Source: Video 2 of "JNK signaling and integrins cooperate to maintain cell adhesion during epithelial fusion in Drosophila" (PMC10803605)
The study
The authors film living Drosophila embryos during dorsal closure, a stage of epithelial morphogenesis involving the lateral epidermis on each side of the embryo and the amnioserosa, an extraembryonic single-layered epithelium lying between the two sides. They compare wild-type embryos with embryos altered in JNK signalling or integrins.

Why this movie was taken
It is the wild-type reference for the mutant movies. The embryo is HS-Moe-GFP/+: a Moesin-GFP fusion under a heat-shock promoter, induced by a 2-hour heat shock before dorsal closure, labels the actin cytoskeleton (greyscale, brighter means more signal). Single panel, dorsal view, anterior left, late stages of dorsal closure, time-lapse confocal microscopy; the methods describe images compiled from 20–30 optical sections. The printed clock runs from 00:00 to 06:04, most likely hours:minutes, or about 7 min per frame over 53 frames (the methods give 5 min in general). Scale bar 30 µm.

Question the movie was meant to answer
How do actin distribution, cell shape and the arrangement of the epidermis and amnioserosa change over time in a wild-type embryo?

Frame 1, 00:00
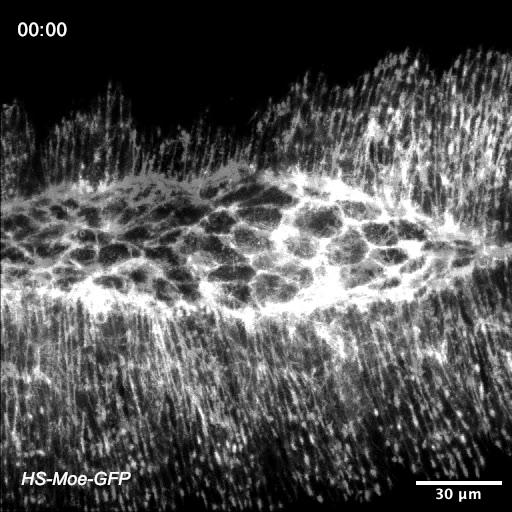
Dorsal closure is sealing the gap on the embryo's back: two sheets of lateral epidermis converge over the amnioserosa, the single-layered tissue between them. In work on this system, actomyosin contraction of amnioserosa cells supplies much of the force; an actin cable along the epidermal leading edge is also under tension, but how far it drives closure is disputed (PMC6469929). Zippering at the corners (canthi), where filopodia and lamellipodia from opposing edges meet, then joins the flanks. JNK signalling in the leading-edge cells and integrin adhesion between the tissues support this process. The movie sets the wild-type course of actin and cell shape against which embryos altered in either will be judged.

Closure is already well advanced. The remaining opening is a tapered eye about 45–50 µm across at its widest; the flanks meet at a posterior canthus, while the anterior end lies outside the field. Epidermal cells are strongly elongated dorsoventrally, their Moesin-GFP-rich borders running in parallel toward the opening. Amnioserosa cells are still broad polygons centrally, roughly 10–15 µm wide, but smaller or narrower near the posterior canthus and anteriorly, so contraction is probably uneven. Moesin-GFP is densest where the tissues meet, consistent with leading-edge cable and protrusions plus compressed peripheral amnioserosa cells, though saturation there prevents separating them. The dimmer flank may simply be tilted away.

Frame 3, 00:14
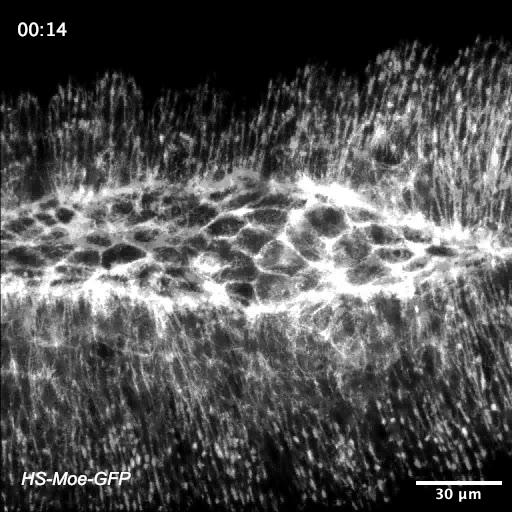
The posterior end of the opening is closing faster than its flanks are converging. The last clearly open amnioserosa cells at the posterior canthus now end roughly 5–8 µm further anterior, while the widest part has narrowed by only a few micrometres. The larger amnioserosa cells near this end have not moved forward with the canthus, so drift alone does not explain its advance; zippering, with the narrow corner cells being compressed or covered, is the likely cause.

Amnioserosa cells are changing shape individually. Some central cells keep broad profiles while neighbours narrow, and one small cell beside the leading edge now has a dense Moesin-GFP rim. That may be apical contraction, or the start of its extrusion; later frames must decide.

Along one flank, rounded, filament-rich outlines now appear among the dorsoventral epidermal borders. They are probably deeper cells, possibly haemocytes or tucked-under amnioserosa, merged by projection, so I would not read this as epidermal cells losing their elongation.

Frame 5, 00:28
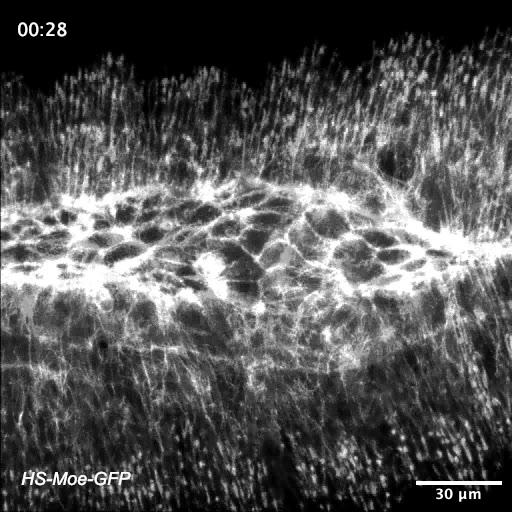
The flanks are now drawing together mainly over the anterior half, while the posterior canthus has almost stalled: its last open amnioserosa cells sit about where they were, so the earlier lead of zippering was not sustained. The anterior opening has narrowed by roughly 3–5 µm, and the epidermis on both sides contributes about equally, each flank moving in by about 1.5 µm. Amnioserosa cells there look flatter and more stretched along the anteroposterior axis, as expected if they shorten across the gap.

The small amnioserosa cell with the dense rim has become a compact, Moesin-GFP-filled mass beside the leading edge, and the neighbouring open area looks larger. This favours strong contraction, perhaps with delamination, but the cell is still present.

Beneath the same flank, rounded outlines now form a row bounded by a filamentous line parallel to the leading edge. An isolated haemocyte cluster is therefore less likely; tucked-under amnioserosa or heart precursors fit better, though deeper optical sections may be what reveals them.

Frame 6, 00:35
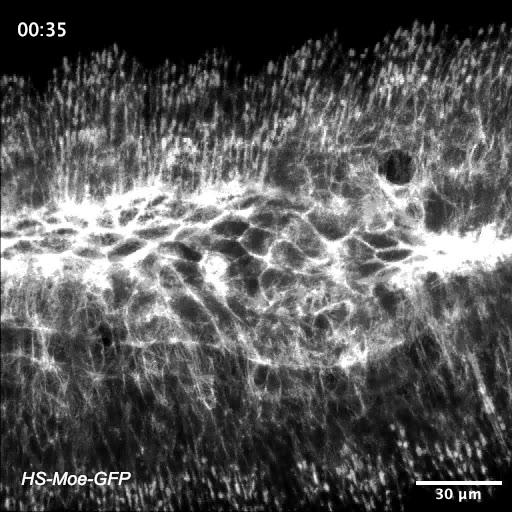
Closure is now working at both places at once: the seam at the posterior canthus has lengthened, and the anterior flanks keep converging. The dense Moesin-GFP seam reaches roughly 7–10 µm further anteriorly while the open amnioserosa cells just ahead of it stayed nearly in place, and the corner cell that was open at 00:28 is now only a slit within it. Zippering over the corner cells therefore explains this better than drift. The seam also became abruptly broader, about 14 µm, as the view moved slightly deeper, so part of the jump may be dense material lying under the join, and an episodic rhythm of zippering cannot be read from it. Anteriorly, the gap narrows by another few micrometres as amnioserosa cells become flatter, spindle-shaped and aligned along the anteroposterior axis.

The compact cell beside the leading edge persists as a rounded, Moesin-GFP-rich ring with a dimmer centre, so delamination remains plausible but incomplete.

Beneath the adjacent flank, long oblique outlines now run from the opening toward the deep boundary line. This favours tucked-under amnioserosa over heart precursors, though not decisively. Leading-edge signal also fades centrally, probably because deeper sections dominate, so I would not infer cable loss.

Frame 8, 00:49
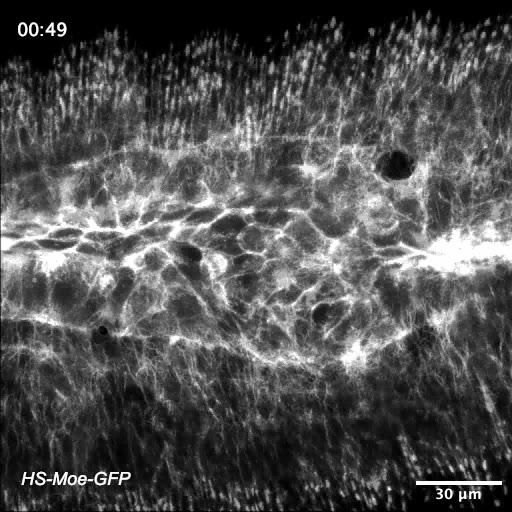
The anterior amnioserosa is still being squeezed between the flanks: the visible strip narrows by roughly 5 µm, to about two or three ranks of spindle-shaped cells. Part of this apparent loss of rows may reflect deeper sampling. The seam at the posterior canthus barely lengthens, which may be a pause in zippering or only its appearance below the surface. The last amnioserosa cells ahead of it have collapsed to slits, so they are probably being compressed before the seam covers them.

Beneath the opposite flank, a second row of large, rounded outlines has come into view, again bounded by a filament-rich line about 20–25 µm from the visible strip. This bilateral arrangement makes haemocytes less likely still. The cells' breadth and their continuity with the exposed tissue suit peripheral amnioserosa, which in other work adheres through integrins beneath the leading-edge epidermis. The bounding lines could be where this tissue meets the heart precursors: in other work those follow behind the leading edge in direct contact with the amnioserosa (PMC5305246) and carry an actin cable along their trailing side (PMC13227416). Both tissues may therefore be in view.

The leading-edge Moesin-GFP and epidermal striations fade as these cells appear, so a deeper view explains this better than cable disassembly. The compact cell remains ring-like; extrusion is unproven.

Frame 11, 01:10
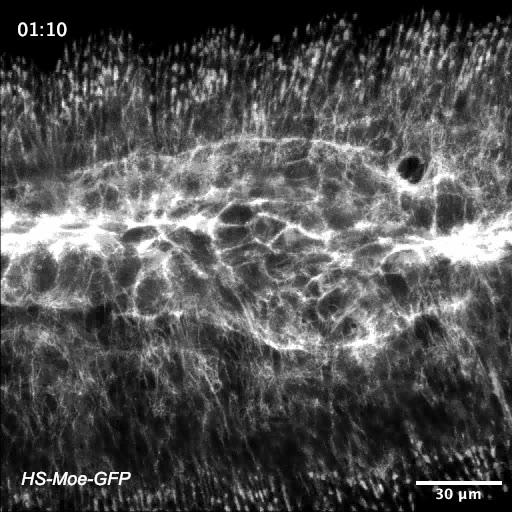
The anterior opening is now nearly shut. Its spindle-shaped amnioserosa cells stay recognisable for the first 14 minutes, then by 01:10 most are reduced to slits within a dense Moesin-GFP band reaching about 40 µm into the field. The opposing leading edges are probably meeting here as the anterior seam approaches, although remaining slits show that sealing is incomplete and a shift in imaging depth may exaggerate the jump. The posterior seam looks little changed, but this deep view may not show how far the surface has zippered, so I would not say which end is leading.

The compact amnioserosa cell shrinks and dims, then is no longer distinguishable, while neighbours occupy its place. This makes delamination likely, though its descent is not directly visible and the view was deepening as it faded. In other work about 10% of amnioserosa cells delaminate before closure ends, as actin and myosin build up across their apices (PMC12402285), which would suit its earlier filling with Moesin-GFP.

The two deep boundary lines now outline a lens around the opening, and one has moved roughly 5 µm toward the midline. This deeper layer therefore seems to converge with the epidermis. The enclosed cells fit tucked-under amnioserosa; the lines may be its margin or a row of heart precursors, which would also converge.

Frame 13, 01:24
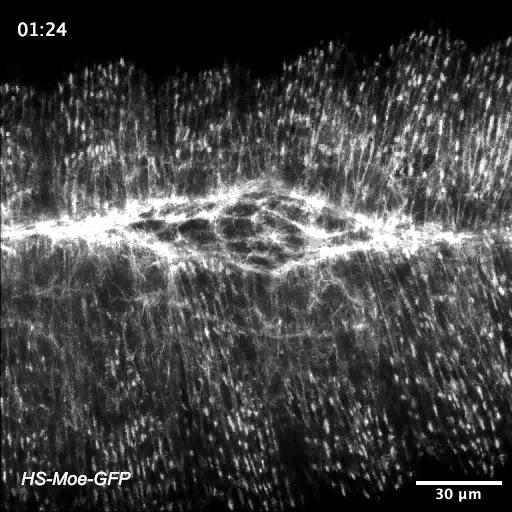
The two seams now enclose a small remaining opening. The posterior seam gains roughly 10 µm by 01:17 and lies further anterior again in the surface view at 01:24. Compared with the surface view at 00:00, that canthus has advanced about 38 µm, an average near 0.5 µm per minute, so zippering has made steady overall progress even though deeper views suggested pauses. The anterior seam, also dense in this surface view, has advanced only a few micrometres since 01:10. The anterior opening has therefore really closed, although how suddenly it did so remains uncertain.

The shallower view shows both leading edges as continuous, Moesin-GFP-rich borders of a diamond about 85 µm long and 30 µm wide, with dorsoventrally elongated epidermal cells behind them. This supports the depth explanation: the cable was not lost. In those epidermal cells, Moesin-GFP that ran mostly in unbroken dorsoventral stripes near the opening at 00:00 now includes many short rods and puncta, so apical actin is probably being gathered into discrete bundles while closure is still under way. Amnioserosa cells inside remain unevenly constricted, some about 10 µm across beside others reduced to slits.

Many rounded cells seen at 01:10 lie where epidermis is now in view, and part of their boundary line persists faintly beneath one flank. They were therefore under the epidermis, as tucked-under amnioserosa would be, though their identity remains unproven.

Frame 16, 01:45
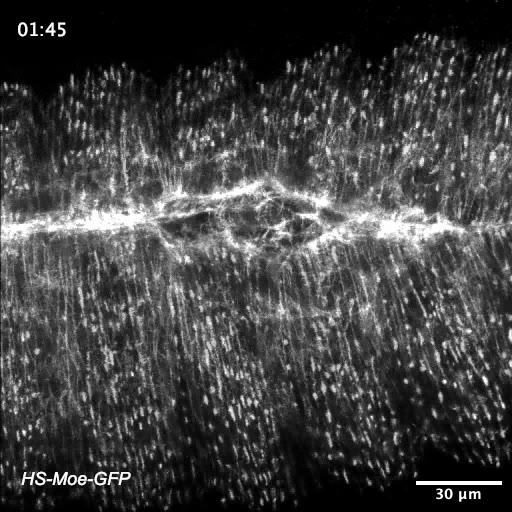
Zippering is shortening the opening from both ends at about the same pace: each canthus advances roughly 8–10 µm in 21 minutes, leaving an eye about 68 µm long. The flanks converge less, narrowing it by about 5 µm. One leading edge hardly moves in the field, but the already sealed midline shifts toward it by about 2 µm, so both edges are approaching the midline while the whole embryo probably rolls slightly. The corner amnioserosa slits have given way to seam. The anterior seam also looks thinner, which the shallower view may explain.

Before the epidermal surface returns at 01:45, deeper views show rounded outlines under both flanks; at 01:38 they run on from the exposed amnioserosa under one flank with no clear border between them. This strengthens the tucked-under amnioserosa reading and suggests that much of this tissue is already internal.

The remaining exposed cells carry Moesin-GFP filaments across their surfaces at 01:45. These are probably apical actin networks still contracting, but the change in depth prevents calling them newly assembled.

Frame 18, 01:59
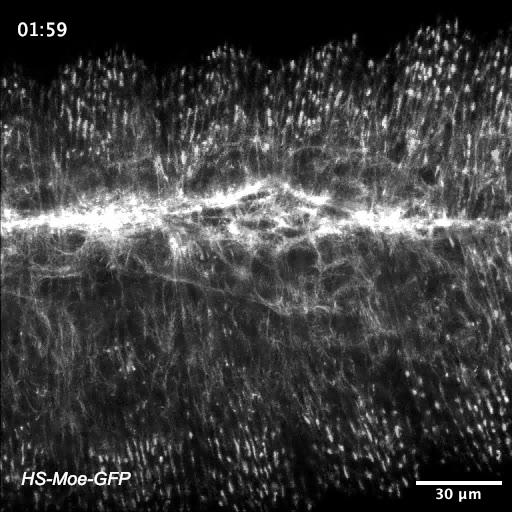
The remaining amnioserosa is shrinking mainly by constriction and flattening of its cells. The broad cell just inside the anterior canthus, about 17 µm long at 01:45, is reduced to slits by 01:52 and stays so. The central cells also narrow across the gap. The anterior edges draw together around the collapsed cell, while the posterior canthus barely advances. Here cell collapse seems to precede sealing, though deeper sampling may exaggerate it.

Beneath one flank, rounded cells about 10 µm across lie between the leading edge and a continuous filament-rich line that slants toward the anterior seam. Part of this line shifts about 2–3 µm toward the midline, about as far as the epidermis above it moves, so the internal layer is gathering alongside the closing flank rather than independently of it. The cells' continuity with the exposed tissue still favours tucked-under amnioserosa; the line could be its margin or a neighbouring row of heart precursors.

The anterior seam is broad again in this deeper view, which suggests that dense Moesin-GFP, perhaps compressed amnioserosa, lies under the join.

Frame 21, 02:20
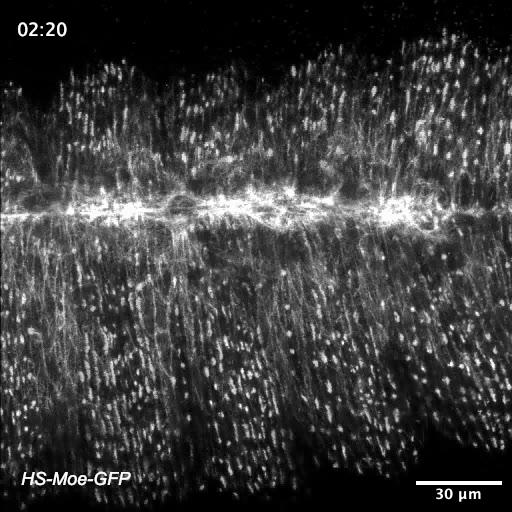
The last exposed amnioserosa is collapsing and the flanks are meeting along nearly the whole remaining opening, rather than only at its corners. One leading edge still arched away from the midline at 01:59 and 02:06, flattens by 02:13, and by 02:20 both edges border a nearly straight, dense Moesin-GFP band about 12 µm across, half the earlier width. Central amnioserosa cells survive only as slits, so sealing is not complete. Their constriction and the pull of the leading edges probably act together.

Near the anterior canthus, epidermal cell borders converge to a point at 02:13, and still gather there, in a looser bundle, at 02:20. The leading-edge cells there are probably pinched locally as the edges meet. A ring-like cell about 9 µm wide now lies on the midline there, in a gap where the dense band is interrupted; it may be a trapped or internalising amnioserosa cell, or a haemocyte.

The seam farthest anterior has thinned, and was already thinner in the deeper 02:13 view, so some real tightening is plausible.

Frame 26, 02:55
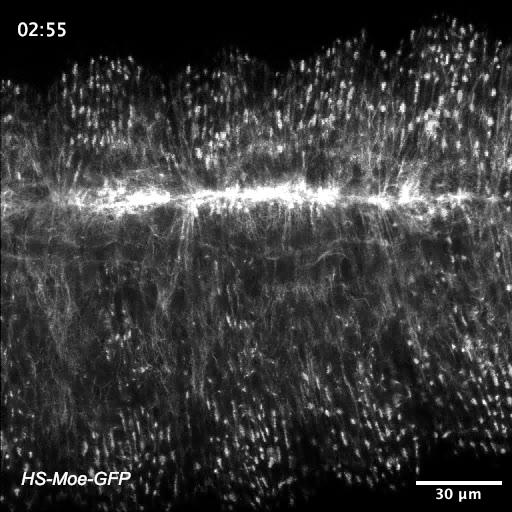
The two epidermal flanks have now met along the whole visible midline, and closure is passing from pulling in to tightening the seam. The remaining amnioserosa slits merge into the band over the first 20 minutes. By 02:55 the band's central part is a straight, Moesin-GFP-dense line roughly 6–8 µm wide, although saturation could still hide compressed cells or incomplete fusion. The ring-like midline cell fades by 02:34 without visibly moving along the seam, which suits internalisation better than a migrating haemocyte, but depth could contribute.

The join is patterned along the body axis rather than uniform: dense blocks of Moesin-GFP, about 15–50 µm long, are separated by fainter gaps. Where the ring-like cell lay, one such gap coincides with epidermal borders from both flanks converging into opposed fans, and a similar pair lies near the posterior canthus. These foci roughly line up with the scalloped segmental grooves, so they are probably sites where matching segments are drawn together. In other work, mismatches left at fusion are corrected by adjusting the width of the fusing front within each segment, so that segment boundaries align (PMC6469929).

A deeper view of one flank now reveals filamentous lines about 15–20 µm from the seam. They probably belong to the margin of internalised amnioserosa or to heart precursors; the fading epidermal puncta there need not mean actin loss.

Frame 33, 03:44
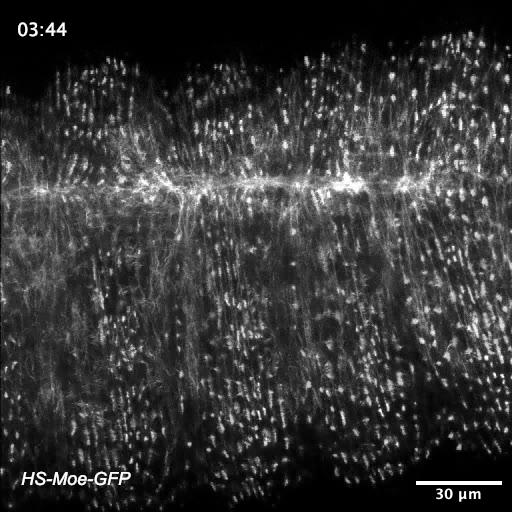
The closure seam is now maturing, as the actin that drew the flanks together is cut back to scattered sites along the midline. The dense Moesin-GFP band is thinner by 03:02, partly because the view is shallower, but it goes on narrowing, to about 4–5 µm on average by 03:23. By 03:44 it is dimmer and broken, a fine line joining a few bright clusters. This suggests that the leading-edge cables and protrusions are being dismantled as opposing cells join, as in other work, where the cable disappears after fusion (PMC6469929), and that compressed amnioserosa no longer fills the seam. The clusters may mark unfinished junctions or trapped remnants, and fusion itself is not resolved.

The opposed fans of epidermal borders persist, so tension or matching at the segment boundaries probably outlasts contact. The epidermal cells stay elongated dorsoventrally, with no clear relaxation yet.

Epidermal puncta reappear across the faded flank at 03:02, confirming that actin had not been lost there. The deep lines largely disappear with that view, so their identity remains open.

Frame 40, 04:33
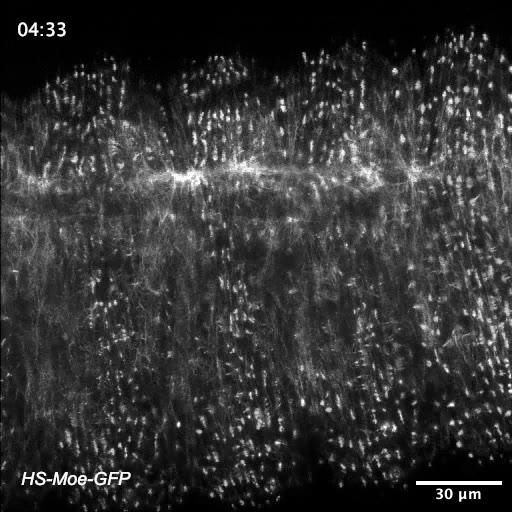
The joined epidermis keeps remodelling its seam: Moesin-GFP thins along most of the midline, and the average signal above the surrounding epidermis falls by about 40%. It persists best at the anterior fan of cell borders, where the band had been fainter when the flanks met; a neighbouring patch and two weaker posterior foci also remain, one of them at the posterior fan. One compact posterior cluster has loosened into a dimmer, wider patch. Disassembly of the closure actin is therefore probably patchy and slow, perhaps slowest where tension remains at the segmental fans. Intensity also wavers between frames, so I would not call brighter foci new assembly.

The seam shifts about 4 µm toward one flank. The epidermis on the other side travels the same way by about 6 µm, and the flank ahead of it moves too, more slowly toward the visible rim of the embryo. This is the pattern expected of slow rolling of the whole embryo, so it is not evidence that one flank is relaxing or pulling more than the other.

From about 04:12, a thin filament-rich line is clear beneath the trailing flank, roughly 15 µm from the seam and parallel to it, as epidermal puncta fade there. This is probably a deeper view. The earlier lens-shaped boundary had drawn in to about 20 µm, so this may be the same structure. In the paper's other wild-type movie a similar lens narrows to straight lines about 10 µm either side of the seam. So straight a line makes a heart-precursor row more plausible, but the margin of internalised amnioserosa remains possible.

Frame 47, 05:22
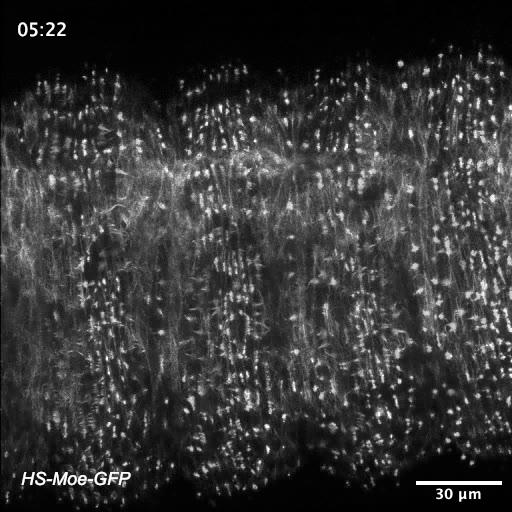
The epidermis is now behaving as one continuous sheet, as the midline loses the concentrated actin used for closure. Most Moesin-GFP foci fade step by step between 04:33 and 05:01, leaving the one at the anterior fan the brightest; it drops too by 05:08, and the seam is then a diffuse, broken band. That last step coincides with a shallower view, since epidermal puncta return across the faded flank. The earlier decline preceded the shallower view and the seam stays weak afterwards, so dismantling of cable and protrusions is probably real and gradual.

The posterior fan has largely opened: borders that met at a star-shaped focus now run nearly parallel across the midline, suggesting that local tension has eased. A faint convergence remains at the anterior fan, so relaxation is incomplete, and the cells remain dorsoventrally elongated.

Many epidermal puncta now look tapered or spiky. They may be apical actin protrusions forming cuticular hairs, although the shallower view also makes them clearer. The deep line is visible until about 05:00, then is lost with depth, leaving its identity open.

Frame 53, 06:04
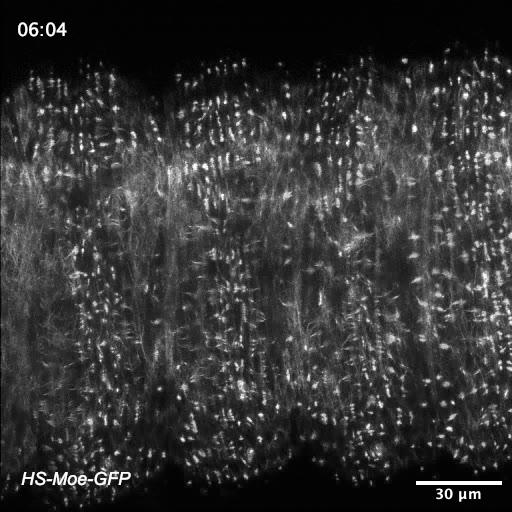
The joined epidermis has now lost nearly all trace of its seam and is differentiating as one sheet. The broken midline band and the last star-shaped convergence fade by about 05:50 and do not return. Epidermal puncta remain visible on both flanks throughout, so a change of depth is unlikely to be the whole cause. This supports gradual dismantling of the closure actin and easing of local tension, although fusion of the opposing membranes is still not resolved.

Moesin-GFP is instead concentrated in segmentally repeated fields of puncta, some now close to or across the former midline. Many puncta are slender, curved or multi-pronged, especially posteriorly, where one cluster about 25–30 µm from the former midline becomes more compact and spiky by 06:04. These are probably actin bundles shaping cuticular hairs or denticles; in other work, actin-based precursors mark the epidermal cells that go on to make denticles (PMC3071738). The fields alternate with puncta-poor tracts of dorsoventral filaments, suggesting patterned cell fates. Cell outlines are too faint to show whether the epidermal cells have relaxed their elongation.

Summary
Dorsal closure seals the embryo's back by drawing two epidermal flanks over the amnioserosa. In other work, amnioserosa contraction supplies much of the force, a leading-edge actin cable contributes to a disputed extent, and zippering joins the flanks. At 00:00 the opening is about 45–50 µm wide, with broad amnioserosa cells inside Moesin-GFP-rich margins. By 00:49 the anterior cells are spindle-shaped and a dense seam has formed at the posterior canthus. Seams from both ends enclose a 68 µm eye by 01:45, while individual amnioserosa cells narrow and at least one disappears, probably by delamination. Rounded cells under both flanks suggest that much of this tissue was already internal. The last exposed cells are slits by 02:20, and by 02:55 the flanks meet along the whole visible midline in dense blocks separated by gaps. The seam thins to scattered foci by 03:44, and these largely fade between 04:33 and 05:50. By 06:04 actin is concentrated in segmentally repeated epidermal puncta and spiky projections, probably forming hairs or denticles.

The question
The movie answers partly. Actin distribution is the clearest part: Moesin-GFP is dense at tissue margins (00:00), then in seams (01:45), then in midline foci (03:44), and finally in patterned epidermal puncta (06:04), which were already forming at 01:24. Tissue arrangement is also clear at the surface, as the flanks converge and the exposed amnioserosa disappears. Measured against the midline both flanks move in; later one-sided movement is mostly rolling of the embryo. Amnioserosa cells narrow unevenly, then become spindles and slits (00:49–02:20). Epidermal cells stay dorsoventrally elongated while their outlines can be followed; later relaxation cannot be judged. Shifting depth and saturation obscure the cable, the internal layer (00:49) and fusion itself. Forces, JNK and integrin roles are not tested, and this is one embryo.

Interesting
Between the surface views at 00:00 and 01:24 the posterior canthus advances about 38 µm, near 0.5 µm per minute. Apparent pauses between them fall in deeper views, so I am unsure they are real. Corner cells are seen as slits before the seam covers them, so their collapse may gate each advance; this is a guess. Ablating corner amnioserosa cells during fixed-depth imaging would test it.

A filament-bounded layer lies beneath both flanks at 00:49, about 20–25 µm from the visible strip. Its cells were under the epidermis with fair certainty and are probably tucked-under amnioserosa. The bounding line draws in with closure and may be the same line seen about 15 µm from the seam after 04:12. It could be the margin of that tissue or the heart precursors, which in other work follow the leading edge in contact with the amnioserosa (PMC5305246). Amnioserosa and cardioblast markers with full z-stacks would decide.

Fusion is segmentally patterned. Opposed fans of epidermal borders roughly align with segmental grooves. The anterior fan lies in a gap of the dense band at 02:20–02:55, yet holds the brightest midline actin at 04:33–05:01; the fans later open. Tension or segment matching there may delay dismantling. The pattern is fairly clear at that fan; the mechanism is a guess. Laser cuts at and between foci, with engrailed and junction reporters, would test whether the foci carry more tension and sit at segment boundaries.

